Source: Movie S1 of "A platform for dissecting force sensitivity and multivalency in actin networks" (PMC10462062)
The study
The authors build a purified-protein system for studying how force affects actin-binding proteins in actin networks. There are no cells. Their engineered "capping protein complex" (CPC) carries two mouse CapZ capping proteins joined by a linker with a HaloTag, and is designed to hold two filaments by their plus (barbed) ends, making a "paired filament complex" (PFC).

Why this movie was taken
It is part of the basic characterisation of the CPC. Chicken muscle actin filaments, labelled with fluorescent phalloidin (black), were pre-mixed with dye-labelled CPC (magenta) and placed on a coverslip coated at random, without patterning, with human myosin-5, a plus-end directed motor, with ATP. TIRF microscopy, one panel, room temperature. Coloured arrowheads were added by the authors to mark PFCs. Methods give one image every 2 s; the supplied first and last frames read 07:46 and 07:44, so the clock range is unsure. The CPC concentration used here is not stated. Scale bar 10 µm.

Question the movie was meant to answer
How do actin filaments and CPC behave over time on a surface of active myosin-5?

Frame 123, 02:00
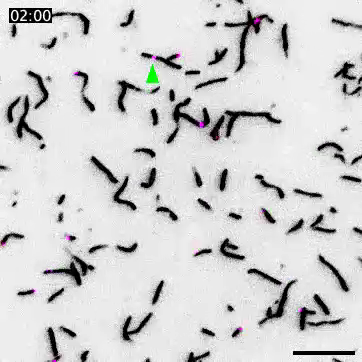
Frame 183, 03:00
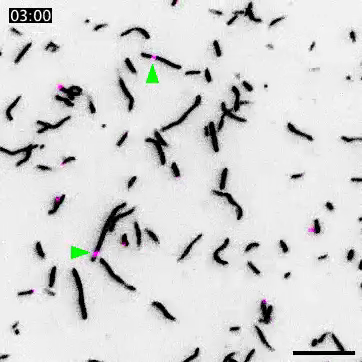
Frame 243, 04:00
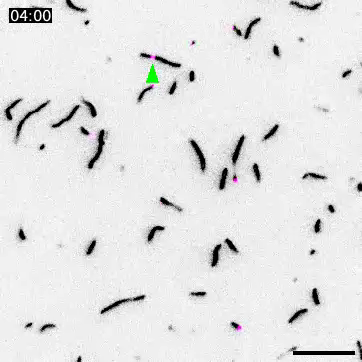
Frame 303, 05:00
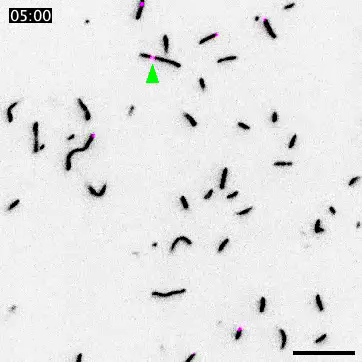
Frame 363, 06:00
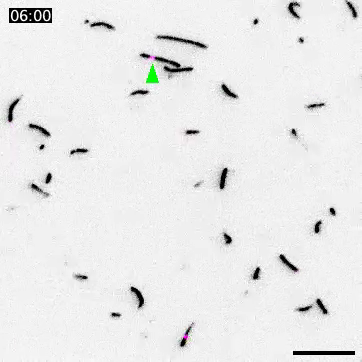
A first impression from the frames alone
The surface beside the longest-lived PFC appears to hold other actin too. A short piece without visible CPC sits just beyond the long arm in sampled images from about 02:00 to 03:04. From about 05:56 another filament is held in nearly the same area, with one end flexing, and it remains at 07:46 after both PFC halves have gone. Repeated holding of unrelated actin there suggests a local patch of inactive motors or adhesive glass. The long arm may share that patch, so the PFC's exceptional life may partly reflect shielding from load. Its slow creep of about 0.3 µm argues against firm adhesion along the whole pair.

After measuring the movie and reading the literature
Stuck actin beside longest-lived pair; shielding unproven
Two unrelated actin filaments get stuck, one after the other, beside the longest-surviving linked pair, which hints at a slightly sticky spot on the glass, but nothing here shows that the spot protected the pair from being pulled apart.

In this assay myosin-5 on glass pulls on pairs of actin filaments joined at their plus ends. One pair survives nearly the whole movie. The reader saw other actin held beside it and suggested a sticky patch that shields the pair from load.

The test that would settle shielding, many lifetimes against local stickiness without inactive motors, cannot be run here. A small version finds no significant relation among 8 marked pairs in this movie or 6 marker positions in Movie S4, though it is too small to exclude one.

What is seen: two unrelated filaments are held at this one site. A short piece is there from the first image to about 185 s. The place then holds nothing for about 160 s. A second filament is held from about 350 s to the end by its right tip while its left end waves. The footprints abut, barely overlapping. The pair's halves have not vanished at the end: both remain partly visible.

Holding is common: about 48 other holds of a minute or more, some longer. Still, the place may be somewhat sticky. After 190 s, 1 of 3 visits became a long hold, against 13 of 1284 elsewhere, though the site was chosen for this. Elsewhere in the field, windows with an early long hold were re-held late more often than others (2-4 of 28-34 against 9-10 of 655-715; p 0.002-0.11, resting on few sites). Movie S4 shows no such repeat.

Evidence on shielding is mixed. For it: at rupture the outer 2 µm of the long arm stayed put for two images while the rest was off the surface; of three other ruptures, one arm also started slowly and the rest moved sooner. Against it: the pair stayed whole while the spot held no other filament, slid 0.3-0.5 µm before rupture, and a second pair about 2 µm from the short piece broke after about 24 s, near the published median.

The paper shows this pair in Fig. 1B and leaves the long tail unexplained. It names inactive motors or glass adhesion for still filaments on stripes. Dead heads are a known nuisance, as are tip-pinned filaments.

Conclusion: real sticking of a known kind, perhaps at a mildly sticky spot; its cause is untested. Shielding of this one pair stays possible, about 20%.

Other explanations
1. A shared sticky patch also holds the long arm and shields the CPC from load: about 20%. For: three objects within about 1-2 µm; the site-memory figures above; at rupture the outer 2 µm of the long arm kept its place for two images (tip x 178-179 at 460 and 462 s) with the inner half off the surface, then moved about 1 µm. Other ruptures were mixed: at (272,313) the left arm moved 3-4 px per image and the right tip only 0-2 px; the PFCs at (94,253) and (195,345) had clearly moved arms within one or two images. So the pause is somewhat unusual, n = 4 ruptures. Against: backward creep before rupture, release within 6 s, null lifetime tests.
2. Balanced tug-of-war or the normal tail of CPC bond lifetimes: compatible with the best explanation. Fig. S2B shows several lifetimes above 400 s; their local surface cannot be checked.
3. Contact between second filament and PFC: about 4%. The PFC predates it by 350 s and they lie about 0.6-1 µm apart.
4. Imaging or splicing artefact: about 1%; neighbours move freely between images.

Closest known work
PMC10462062 (source, opened): same PFC; names inactive motors or glass adhesion on stripes, not for this PFC.
PMC6494787 (nearest outside paper, opened): 'dead' myosin heads obstruct gliding; removing or blocking them raises the motile fraction. Same kind of sticking; muscle HMM, no linked pairs.
PMC9719553 (opened): gliding microtubules pinned at the leading tip, probably by defective kinesin or dust, while the body moves.
PMC12056559 (opened): simulation of filaments pinned at one end.
What is left as new: only the untested idea that local sticking lengthens the life of a linked filament pair.

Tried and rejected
Unmerged holds with uniform placement gave p 0.01-0.015, weakened to 0.04-0.06 after merging re-detections and weighting by traffic. My first claim that plain chance explains the site was narrowed after the visit and re-hold tests. My first claim that the post-rupture pause is not distinctive was withdrawn after looking at more ruptures. The 310 s hold at (241,330) beside a PFC that broke in the first seconds was not used: the crop shows a crowded knot of changing filaments.

